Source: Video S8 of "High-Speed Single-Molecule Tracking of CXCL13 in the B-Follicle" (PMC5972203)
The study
The authors built a high-speed widefield fluorescence microscope and tracking software to follow single dye-labelled molecules, and used it to measure how the chemokines CXCL13 and CCL19 move in vitro, in collagen and (CXCL13) in mouse lymph node sections.

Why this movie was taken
It is a cell-free reference sample for the tracking. A plasma-cleaned coverslip was incubated with heparan sulfate; human CXCL13 singly labelled with the far-red dye Alexa Fluor 647 (10 nM in PBS) was added for 15 min and unbound chemokine was washed off. There is one panel, a narrow strip of the camera field, shown in red: brightness reports Alexa Fluor 647 fluorescence, on a noisy background. According to the caption, molecules tracked by the software are overlaid with a white line. The printed clock runs from 0 to 49 ms over 77 frames (about 0.65 ms per frame); playback is slowed 100×. Scale bar 1 µm.

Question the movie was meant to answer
How do individual labelled CXCL13 spots behave on a heparan sulfate-coated surface, in position and in brightness, from frame to frame?

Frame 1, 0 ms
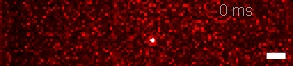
CXCL13 is a small, basic chemokine that lymph node follicular stroma secretes to draw in B cells through their receptor CXCR5. Like many chemokines, it also carries positively charged surfaces that grip heparan sulfate, a sulfated sugar chain of the matrix and cell surfaces. In tissue, that binding is thought to hold chemokine locally and shape the gradients that B cells read. Here the system is reduced to two partners: heparan sulfate adsorbed to glass, and CXCL13 carrying one Alexa Fluor 647 each. Because unbound chemokine was washed off, most remaining molecules should be surface-held. The film asks whether they stay put, hop or leave. A free protein this small would probably cover about half a micrometre per 0.65 ms frame, so binding should be easy to tell from free diffusion. A lone dye should also go dark in a single step if it blinks or bleaches.

At 0 ms the software has accepted one CXCL13 candidate, marked by the white dot with a few brighter pixels around it. Each molecule yields few photons in so short an exposure, so the loose bright cluster in the close-up could be a second, untracked molecule or just noise. One frame cannot yet show whether either is bound.

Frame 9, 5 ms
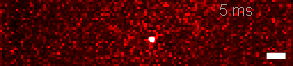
The tracked CXCL13 is behaving as a surface-held molecule. Over 5 ms its white track does not run off across the field but folds back on itself, thickening into a compact blob about 0.3 µm across, part of which is the width of the drawn line. A free chemokine would probably have wandered more than a micrometre in this time. The remaining wobble could come from locating the dye with few photons, or from CXCL13 swaying on a flexible heparan sulfate chain; this film cannot separate the two. Nor can it exclude CXCL13 stuck directly to bare glass. The track stops thickening at about 3 ms, but some emission still borders it, so the dye has probably neither bleached nor entered a long dark state.

A second CXCL13 candidate was tracked for a single exposure at 3 ms, about 2.5 µm from the first and roughly 0.2 µm from the loose cluster noted at 0 ms. That cluster had faded by about 2 ms, so the emission came back in nearly the same place. Loose emission lingers around this spot after its track ends, with no compact spot by 5 ms. This fits a retained molecule with a weak, intermittent signal, although one short track cannot exclude noise.

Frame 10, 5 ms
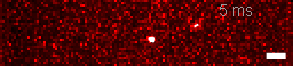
The second CXCL13 candidate is detected again, within about 0.1 µm of where it was tracked at 3 ms and about 2.5 µm from the first. Its short track lies in a cluster of bright pixels roughly half a micrometre wide, about what the blurred image of one dye should look like, so a real molecule is more likely than a chance noise peak. A return to the same place within about 2 ms favours one retained CXCL13 whose signal dropped out over a fresh landing from solution. Alexa Fluor 647 is known to go dark reversibly, for times from a few milliseconds upward in switching buffer (PMC4444241), but a chance shortage of photons would give the same brief gap.

The track's single segment spans only about 0.13 µm, less than a typical free-diffusion step, but one step proves nothing by itself. Binding would show as a track that folds back on itself. The first CXCL13 has not moved beyond its compact blob, consistent with continued retention.

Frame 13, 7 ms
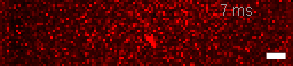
The first CXCL13 is most likely still held at its original site, even though tracking of it has stopped. With the white overlay gone, its own emission can be seen: faint as 7 ms begins, then a bright patch about 0.6 µm across where the track had been. Photobleaching would not allow this recovery, whereas a fresh molecule landing on the same spot is unlikely. A chance shortage of photons, or a blink shorter than one exposure, could have pushed the dye below the detection threshold.

The second CXCL13 folded its track back into a blob roughly 0.2 µm wide by 6 ms, so it too was briefly confined. Loose emission remains at its site as 7 ms begins, after its track has ended, and is gone one exposure later. Both tracks therefore lapsed while both sites still emitted weakly, so track length cannot be read as binding lifetime. A dark state is the likelier reason for the later loss: in surface plasmon resonance, mouse CXCL13 left heparan sulfate at only about 0.006 per second (PMC5666081), a dwell of minutes. Bleaching remains possible until emission returns to the same site.

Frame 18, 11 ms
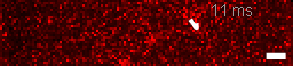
The first CXCL13 remains held where it was: tracking resumed at its original site from 8 to 10 ms, and the new track stayed within about 0.2 µm. By 11 ms tracking has lapsed again, but weak emission persists at that spot. This supports the earlier reading that its interruptions come from scarce photons or brief blinks rather than unbinding.

The second CXCL13 site has become active again, now together with emission just beside it. A loose, elongated cluster appeared at 9 ms, brightest about 0.5 µm from where the second molecule had been tracked. The new track starts close to that spot, spans roughly 0.5 µm in one frame, and ends within about 0.1 µm of the second molecule's earlier position, before hooking through a much shorter step by 11 ms. One CXCL13 could have hopped between heparan sulfate chains. However, averaging the exposures so far leaves two separate patches of emission about 0.6 µm apart, so two neighbouring retained molecules linked together is the simpler reading. A return to an already used position also weakens the idea of a fresh landing.

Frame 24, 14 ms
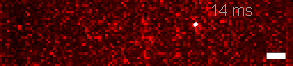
The second CXCL13 site now looks like two retained molecules about 0.6 µm apart. With no track drawn, emission clusters from 11 to 13 ms near where the hooked track ended. A new track then steps back about 0.35 µm toward that earlier track's start, pauses, and by 14 ms a fresh short track lies near the hook again. In several exposures between 11 and 13 ms, emission stands at both positions at once, and both persist when the exposures so far are averaged.

One CXCL13 hopping between heparan sulfate sites should favour one position at a time, unless it moved within a single exposure, and position error on one dye would not leave two separate peaks. The alternating track is therefore better explained by two held molecules whose dyes brighten in turn and are joined by the software.

The first CXCL13 is probably still bound. It is tracked for only one exposure, at 12 ms, yet emission stays clear at its site from 11 ms until it weakens in the last exposure, so most of this lapse reflects detection rather than darkness.

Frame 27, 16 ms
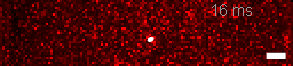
The first CXCL13 is still at its original site. At 15 ms its dye re-emerges as a compact cluster about 0.5 µm across and tracking restarts, and by 16 ms the new track has folded into a blob roughly 0.3 µm wide. Another recovery in the same place again argues for a retained molecule with an intermittent signal, not repeated unbinding.

The second CXCL13 stayed near the hook through 15 ms with no new long step, so it was locally confined for at least this short stretch. Its track then ended, yet weak, elongated emission lingered there as 16 ms began, before no distinct spot remained. Loss of detection therefore came before any clear loss of signal. Blinking or bleaching would explain the loss more easily than release.

A compact untracked patch also brightened as 16 ms began, about 1 µm from the first molecule. Because the first CXCL13 was tracked simultaneously, this was not that molecule hopping. Weaker emission had already gathered at the same place from 11 to 14 ms, so another retained CXCL13 that the software misses is more likely than a brief visitor or noise.

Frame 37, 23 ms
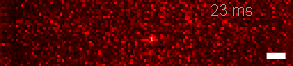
The first CXCL13 is probably still held at its original site, after its longest tracking lapse so far. Its track stayed a compact blob to 18 ms, then tracking stopped for roughly 4 to 5 ms. By 23 ms a bright cluster with a new short track lies within about 0.1 µm of the old one, whereas a free chemokine would probably have wandered more than a micrometre.

The dye did not go dark for this gap: emission remained at the site in most exposures, as a compact cluster at 19 ms and a looser one at 20 ms, dropping close to the noise only around 21 ms before a bright patch appeared late in 22 ms. The lapse was therefore mainly one of detection, with at most a very short blink, which makes release and rebinding, or replacement by another CXCL13, unlikely.

A separate untracked patch, about 2 µm away, appeared at 18 ms and again at 20 ms, with weaker emission late in 22 ms, each time within about 0.1 µm of the same place. Such repetition points to another retained CXCL13 that the software does not follow, although an impurity on the glass would look the same.

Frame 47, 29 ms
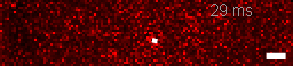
The first CXCL13 most likely stays bound at its original site while its fluorescence swings widely. Its track continues into 24 ms and then stops, leaving a broad, weak cluster that strengthens at 25 ms into a bright patch about 0.6 µm across, a plausible size for one dye's blurred image. Tracking resumes late in 25 ms and is compact by 26 ms. Emission loosens at 27 ms, falls close to the noise for two exposures at 28 to 29 ms, probably a short blink, and then a new track forms at almost the same place.

The 29 ms track is centred roughly 0.2 µm from its predecessor. Position error or sway on a heparan sulfate chain could explain so small an offset, as could a short hop; one displacement cannot decide. The bright 25 ms patch carried no track, probably because a track is drawn only once a second detection has been linked to the first.

The second CXCL13 was not tracked in this interval, yet a loose cluster stands at its site at 27 ms, and weaker emission appears there from about 25 ms. Its dye had therefore not bleached when tracking of it ended at 15 ms.

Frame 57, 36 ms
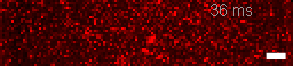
The first CXCL13 most likely remains on its heparan sulfate patch, flickering through several very short dim spells. Its track persists to 30 ms and stops. Emission is weak through both exposures at 31 ms, returns as a loose cluster at 32 ms, vanishes for one exposure as 33 ms begins, and is back as a clear cluster by the end of 33 ms. Tracking resumes at 34 ms, about 0.2 µm from the 29 ms position, and compacts by 35 ms. Late in 35 ms the track and nearly all emission disappear together, then at 36 ms a bright patch about 0.5 µm across sits at the site.

These dark moments last only an exposure or two, about 0.7 to 1.3 ms, so they look like true short blinks rather than one long dark state. Return each time to the same place argues against bleaching, and release with rebinding would have to be improbably fast. The offset is within what position error, a swaying chain or a short hop could give. The 36 ms patch is untracked, probably because a new track needs a second linked detection.

The second CXCL13 gave no track here.

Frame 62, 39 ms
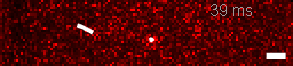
The first CXCL13 is still held at its site, now alongside a candidate that behaves quite differently. Its emission weakens at 37 ms, regains a compact cluster within about a frame, and is then tracked to 39 ms in a blob only 0.2 µm or so across. A dip this brief fits scarce photons or a short blink, with the molecule staying bound.

About 3.7 µm away, another candidate is tracked from 38 ms and by 39 ms has covered about 0.8 µm in two steps without folding back. That pace is near free diffusion, so it may be a CXCL13 moving through the solution. However, little emission surrounds the track, and when the exposures so far are averaged, three faint fixed patches lie along its path. Dim retained molecules brightening in turn, or noise peaks, linked by the software would draw the same line.

The neighbour of the second CXCL13, about 2.2 µm from the first, brightens as a small elongated patch at 37 ms, is tracked briefly at 38 ms, then is lost. It lies within about 0.2 µm of where emission stood beside the second molecule around 9 to 13 ms, so this is probably a retained CXCL13 blinking back into view.

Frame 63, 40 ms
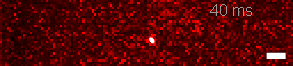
The first CXCL13 stays held while the fast-moving candidate disappears without any sign of being caught. By 40 ms the long track is gone, and neither its path nor its end shows a compact patch of emission, only scattered bright pixels. Capture by heparan sulfate should have left a spot folding back on itself, unless the dye went dark at that moment. A free CXCL13 could have diffused out of focus this quickly, but separate dim molecules or noise peaks linked together remain at least as likely, so this track is weak evidence for a mobile molecule.

The first CXCL13's track stays within about 0.3 µm and has shifted by less than 0.1 µm, within likely position error or chain sway. Its continued tracking means the other track's loss was not a field-wide detection lapse.

A loose, untracked cluster lies about 2.5 µm from the first molecule in both frames, within about 0.3 µm of where the second CXCL13 was tracked up to 15 ms. That molecule has therefore probably stayed at its site and is brightening again.

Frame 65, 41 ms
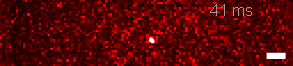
The first CXCL13 stays held at its site. Its track hardly grows over these two exposures, staying within about 0.3 µm and becoming only slightly rounder at 41 ms, with bright pixels still hugging it. The dye is therefore still emitting, and such small additions fit position error or sway on a heparan sulfate chain.

The second CXCL13 is caught again by the software: late in 40 ms a brief track lies about 2.5 µm from the first molecule, within about 0.2 µm of the loose cluster just seen and of this molecule's tracks up to 15 ms. Reappearance in the same place after some 25 ms supports lasting retention with an intermittent signal, although a different CXCL13 held at that spot would look the same.

By 41 ms its track has ended and little emission remains there, while loose emission brightens about 0.6 µm away, where its neighbour was tracked at 38 ms. The first molecule was tracked throughout, so this was not a field-wide lapse. Both positions have emitted together before, so two dyes flickering independently explains the switch better than a hop.

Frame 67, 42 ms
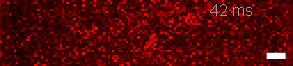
The first CXCL13 is most likely still bound, and it keeps emitting after its track ends. The track barely changes into 42 ms, then the overlay disappears, exposing a ragged, elongated patch about 0.5 by 1 µm over the same site. Emission outlasting tracking argues against bleaching or release as the cause of this lapse. The elongation is probably uneven photon noise around one dye, though a close neighbour or slight movement during the exposure could also stretch it.

The neighbour of the second CXCL13 is also emitting, about 2.3 µm from the first, where a patch roughly 0.7 µm across stands out late in the interval without being tracked. It lies about 0.6 µm from the candidate tracked at 40 ms, so it is not that molecule's site, but it matches the place tracked at 38 ms. One exposure earlier, emission stood at both this place and a looser cluster nearly 1 µm away, near the second CXCL13. Two retained molecules flickering separately therefore fit better than one chemokine crossing between them, though each patch is still close to the noise.

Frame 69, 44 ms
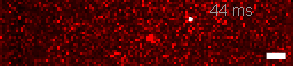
The neighbour of the second CXCL13 now behaves like a surface-held molecule in its own right. The untracked patch about 2.3 µm from the first molecule has become a tracked spot: a short segment at 43 ms lies within about 0.1 µm of that patch, and by 44 ms it has thickened into a blob about 0.2 µm across without moving away. A free chemokine would probably have moved about half a micrometre per exposure. The blob also lies within about 0.2 µm of the track seen at 38 ms, so the same place has now been tracked twice, which makes a chance run of noise unlikely. Binding to heparan sulfate and sticking to bare glass would look alike.

The first CXCL13 probably stays bound. Its emission loosens at 43 ms, then gathers into a bright, compact patch about 0.4 µm across at 44 ms, with an offset of roughly 0.2 µm that uneven photon noise or chain sway could give. It is bright yet untracked while the other molecule is tracked, so neither bleaching nor a field-wide detection lapse explains its missing track.

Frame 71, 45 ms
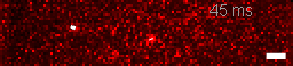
The first CXCL13 remains bound, and tracking has now caught up with its emission. Its bright patch stretches briefly, then at 45 ms carries a new track about 0.2 µm long, within roughly 0.1 µm of where it sat at 44 ms. Recovery at the same spot supports the earlier reading that the missing track was a detection or linking lapse.

The held neighbour of the second CXCL13 was lost within one exposure, leaving only scattered bright pixels at its site. As it has dimmed and returned here before, another blink or shortage of photons is more likely than release, though bleaching is possible.

Meanwhile, another retained CXCL13 has probably come into view about 4 µm from the first molecule, where a short track thickens into a blob about 0.3 µm across. It lies about 6 µm from the one just lost, too far for a single diffusive step, so it is almost certainly not that molecule hopping. Loose emission had been gathering at this place since about 42 ms, and faint emission stands there when all earlier exposures are averaged. This suggests a molecule already on the surface that brightened enough to be followed, not a fresh landing.

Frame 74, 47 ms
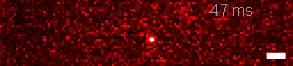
The first CXCL13 stays bound and is now emitting steadily enough to be tracked through every exposure in this interval. Its short track folds into a compact blob under 0.3 µm across by 47 ms, with its centre shifting by less than 0.1 µm, while bright emission hugs it throughout. A free chemokine would probably have moved about a micrometre over these three steps, so the wobble again fits position error or sway on a heparan sulfate chain. This steady spell after so much flicker, in the same place, shows that the dye was not bleached, if it is the same molecule.

The candidate about 4 µm away lost its track within one exposure, and its emission then faded over the next two or three rather than moving off. Because emission had gathered there before tracking began, it is probably a retained molecule that has dimmed again; bleaching also remains possible.

The neighbour of the second CXCL13, lost after 44 ms, shows loose emission again from late in 46 ms into 47 ms, within about 0.2 µm of its tracked position. A return to the same place favours a blink over release, although the signal is close to the noise.

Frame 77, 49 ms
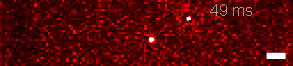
The first CXCL13 ends the film as it began, most likely held at one site on the surface. Through 49 ms its track stays under about 0.3 µm across and its centre shifts by less than 0.1 µm, with some bright emission still beside it. If this is one molecule throughout, the roughly 49 ms it stayed is only a minimum binding time, because the recording stops before any release. That is expected: in surface plasmon resonance, mouse CXCL13 left heparan sulfate at about 0.006 per second (PMC5666081), so a bound molecule should last minutes. Lasting retention fits CXCL13 gripping heparan sulfate, but without a bare-glass comparison here, direct sticking to the coverslip remains possible.

The neighbour of the second CXCL13 gains a short track again at 49 ms, about 0.2 µm long and roughly 2.3 µm from the first. It lies within about 0.1 µm of the blob tracked at 43 to 44 ms, and loose emission had already returned there by 48 ms. Three separate tracks at this place, at 38, 43 to 44 and 49 ms, point to a retained molecule recovering from dim or dark spells; capture of a new CXCL13 at that exact spot is less likely.

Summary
CXCL13 guides B cells, and basic residues in its C-terminal helix and tail bind heparan sulfate (PMC5666081), which is thought to hold chemokine locally in tissue. Here, singly labelled CXCL13 sits on a heparan sulfate-treated coverslip after washing, so most remaining molecules should be surface-held. A free chemokine would probably move about half a micrometre per exposure.

One bright site stays occupied throughout. Its track folds into a compact blob by 3 to 5 ms, and its position at 49 ms is within 0.1 µm of that at 0 ms. Tracking lapses repeatedly, the longest time from 18 to 23 ms, but emission usually continues; it falls close to the noise only for an exposure or two, as at 28 to 29, 33 and 35 ms, and returns in place.

A second, dimmer site lies about 2.5 µm away and is tracked at 3 to 6, 14 to 15 and 40 ms. A neighbour about 0.6 µm from it, 2.3 µm from the first, is tracked at 38, 43 to 44 and 49 ms. Tracks that alternate between the two at 10 to 14 ms probably join separate molecules. Averaging the whole film reveals roughly ten more faint fixed spots, most never tracked. One track running 0.8 µm around 39 ms is not convincing motion.

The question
The movie answers this well for position and partly for brightness. In position, retained CXCL13 stays put: the first site's average position shifts by less than 0.05 µm between quarters of the film, and the faint spots recur in place in its first and second halves. Excursions of about 0.2 µm within tracks can be position error or chain sway; short hops are not needed. In brightness, the first site fluctuates well beyond the background noise, with dark moments of about 1 ms, but ends about as bright as it began, so if it is one molecule, it never permanently bleached. Emission often persists untracked, so track length is not binding time. Mouse CXCL13 leaves heparan sulfate at about 0.006 per second in surface plasmon resonance (PMC5666081), so release within 49 ms should be rare. Without bare glass for comparison, heparan sulfate is not shown to cause retention, and overlay, noise and display clipping prevent a clean intensity trace.

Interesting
First, most retained emitters are missed exposure by exposure. About a dozen fixed spots besides the first appear on averaging, including those 1 and 2 µm from it that flash untracked at 16 and at 18 and 20 ms. The same camera positions are not bright in the companion CCL19 or BSA films, so a fixed camera pattern is unlikely. I am confident of the spots, less so that each is CXCL13; unlabelled heparan sulfate and bare-glass controls would test this. Counts and lifetimes from tracks alone would be biased.

Second, the two neighbouring spots emit together in at least a dozen exposures, which argues for two dyes rather than one CXCL13 hopping between chains. Confidence is moderate to high. Linking such neighbours would create false steps of 0.35 to 0.5 µm and inflate apparent mobility. The 39 ms track, which runs along three faint fixed spots, may be a similar artefact, with lower confidence. Two-colour CXCL13 mixtures at lower density would test both.

Third, the flicker is probably photophysical. Alexa Fluor 647 off-times range from several milliseconds to tens of seconds in switching buffer (PMC4444241); the shortest dips here are briefer and may be other dark states or scarce photons. Varying laser power and soluble CXCL13 concentration would help: blinking should follow light, recapture should follow concentration.

